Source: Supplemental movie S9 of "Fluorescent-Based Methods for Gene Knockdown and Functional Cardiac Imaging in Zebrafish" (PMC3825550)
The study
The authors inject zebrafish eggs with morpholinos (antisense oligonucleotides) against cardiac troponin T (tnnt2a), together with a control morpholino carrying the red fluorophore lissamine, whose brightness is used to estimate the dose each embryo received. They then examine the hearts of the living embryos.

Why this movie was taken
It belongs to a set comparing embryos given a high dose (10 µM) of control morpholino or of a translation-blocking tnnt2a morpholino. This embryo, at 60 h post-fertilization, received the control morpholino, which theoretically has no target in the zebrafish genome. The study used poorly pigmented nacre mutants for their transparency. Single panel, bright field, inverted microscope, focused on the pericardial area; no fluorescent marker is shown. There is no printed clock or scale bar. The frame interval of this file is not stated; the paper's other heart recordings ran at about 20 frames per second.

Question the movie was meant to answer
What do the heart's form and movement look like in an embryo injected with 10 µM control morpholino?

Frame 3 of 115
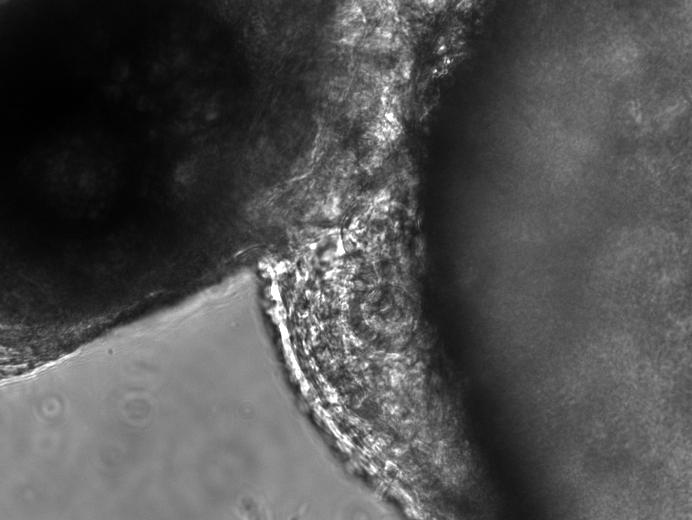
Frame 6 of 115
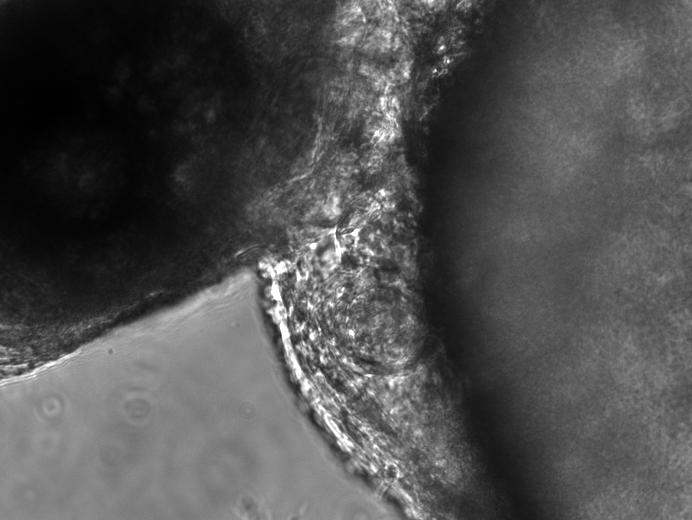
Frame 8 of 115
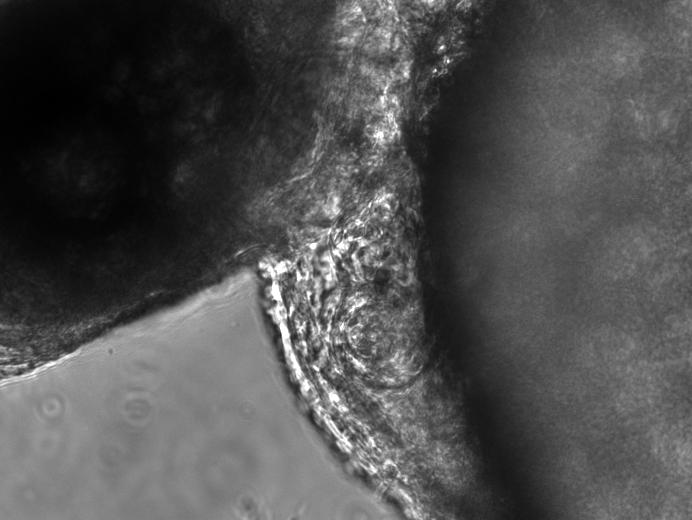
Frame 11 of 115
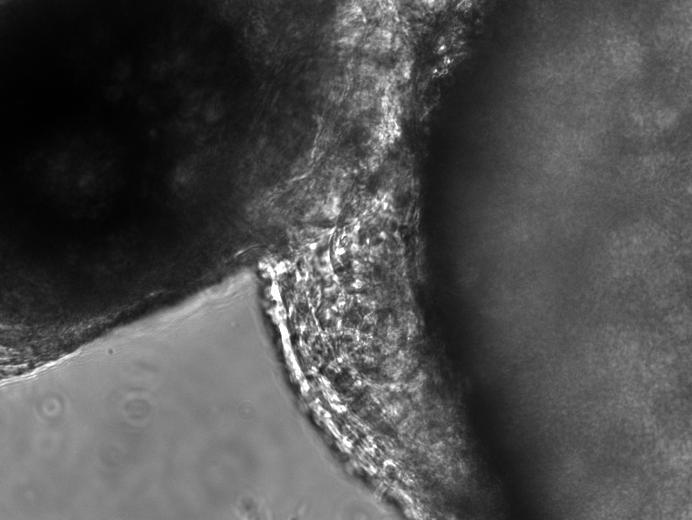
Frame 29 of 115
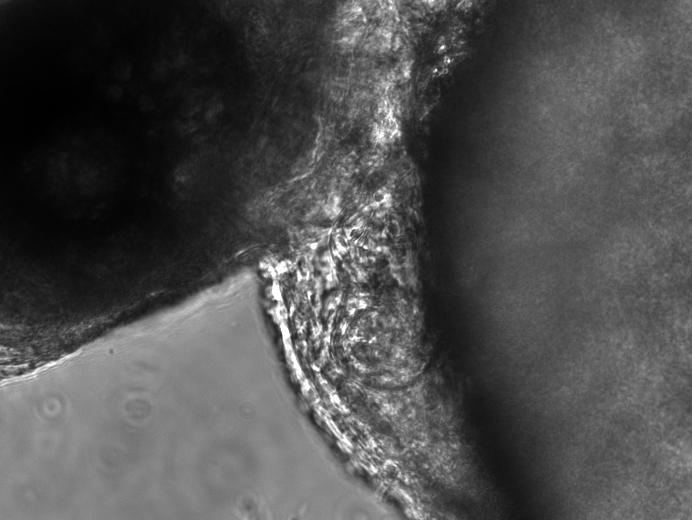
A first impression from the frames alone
A granular field next to the body wall appears when the yolk-side chamber is small: possibly the missing counter-phase chamber. Seen: near the chamber's smallest phase (frames 14, 46, 56, 66, 88, 98, 108) the band beside the body wall is packed with discrete bright granules. Near full (frames 7, 17, 29, 69, 79, 91, 101) the same band shows arcs and streaks instead. The notes found only two profiles moving in phase and saw no alternation. Known: atrium and ventricle normally alternate, and in a compact sac something must occupy the space a contracting chamber gives up. Inference: these granules may be blood cells in the other main chamber, overlapping the first and filling as it empties. The two in-phase profiles would then be parts of one chamber. Stationary skin or pericardial cells uncovered as the heart moves away would look similar.

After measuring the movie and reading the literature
A second heart chamber probably fills in counter-phase
In this control zebrafish embryo, part of the grainy patch beside the body wall is material that changes from beat to beat and is most active when the visible chamber is small, most likely blood cells in the other chamber of a normally alternating heart.

No marker identifies either chamber in this movie, so the atrial reading is inference. What can be shown is a split between two territories.

Sorted by position in the beat, the wall-side field shows granules when the ring is small and arcs when it is full. I then kept only the signal that differs between beats at the same phase, which fixed tissue should not produce. Beside the wall it is stronger at the small phase in 11 of 11 beats at three sites; in the upper, yolk-side region it is weaker in 11 of 11 beats at two sites. The middle of the field is less clean, 9 of 11, and the area below the ring goes with the wall side. The two territories peak nearly half a cycle apart, and wrong beat periods abolish this.

Two artefact tests were run. Blur should mainly remove fine detail, but the wall-side effect is largest at coarse scales. Replaying the averaged movie with jitter gives the opposite sign in the band. Fixed tissue does account for the outer strip, which repeats after three beats, while about 60-75% of the change in the inner field does not repeat.

Some evidence does not help. The granules drift upward together before the ring is smallest, but so do neighbouring windows while the ring's border rises; this cannot be taken as filling. Their apparent stop rests on a weak correlation peak. Total contrast does not show the split.

Repetition is limited. S8 shows the layout at two of three wall-side sites, 12 of 13 beats each. S7 is partial, two of three sites with small effects and one opposite. S2 and S3 do not show the same layout. The non-beating S12 heart shows nothing.

The best explanation is ordinary: a counter-phase, blood-filled chamber, probably the atrium, overlapping the ventricle. I put 0.8 on the chamber and 0.7 on its being the atrium. Displacement of one chamber's cells past fixed windows is not excluded. That the ring and upper profile form one chamber is suggested only by the S7 shape; the upper profile may be outflow tract.

The source paper measures ventricles only; its four figures contain no atrial curve. Fig. S2 could not be opened. The nearest paper, PMC8221393, already gives separate atrial and ventricular volume curves at this stage, so no new biology remains.

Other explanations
1) Fixed skin or pericardial cells uncovered as the heart moves away. For: outer strip repeats, r about 0.66 at 3 beats. Against: 61-76% of beat-related change in the inner field does not repeat. A real contributor; as whole explanation 0.08.
2) Motion or registration artefact. For: inner-wall residual rises in the fast phase (495 at 0.42). Against: jitter replay gives the wrong sign and far smaller size in the band. 0.03.
3) Exposure blur turning granules into streaks. Tested: the finest scale shows little change (1.13) and the coarsest most (2.54), opposite to simple blur. Strong streaking could still average out cell texture. 0.05 as whole; likely contributes to the arcs.
4) Cells of ONE chamber displaced or carried past fixed windows. For: shared upward drift of all windows, and the area below the ring also counter-phase. Against: stable split with opposite signs, yolk-side against wall-side. Not excluded, 0.1.
5) Upper territory is the outflow tract, not ventricle: open, about even. It would leave the wall-side conclusion unchanged but weaken the one-chamber reading of the two profiles.

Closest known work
Nearest: PMC8221393 (opened in part): separate atrial and ventricular volume-time curves from light-sheet imaging at 2-5 dpf. Same: two chambers followed through the cycle at this stage. Different: labelled myocardium and 3D volume instead of unlabelled texture. Nothing biological is left as new; only the unlabelled bright-field way of seeing it in this recording.
PMC3751826 (opened in part): atrial then ventricular contraction, with particle image velocimetry at the AV canal, including 60-70 hpf.
PMC6858381 (opened in part): names blood-cell positions as non-periodic variation in bright-field heart images, the principle used here.
PMC6333808 (opened in part): bright-field ventricular intensity; separate atrial contraction is not registered.

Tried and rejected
Total local contrast by phase: patchy, no clean split. Granule drift as proof of filling: withdrawn, because other windows share it. Short-lag correlation alone: cannot tell fixed wall from slow drift. Displacement tracking in ring and top: near the mismatch level at most phases. Automatic border tracking jumped to the window edge at some phases; the folded kymograph was read. S2 and S3, scored with automatically chosen patches: circular and different layout, not counted as repeats. S8 half-frequency peak: fits aliasing of higher harmonics (inference). Searches for reciprocal or suction filling found nothing closer.

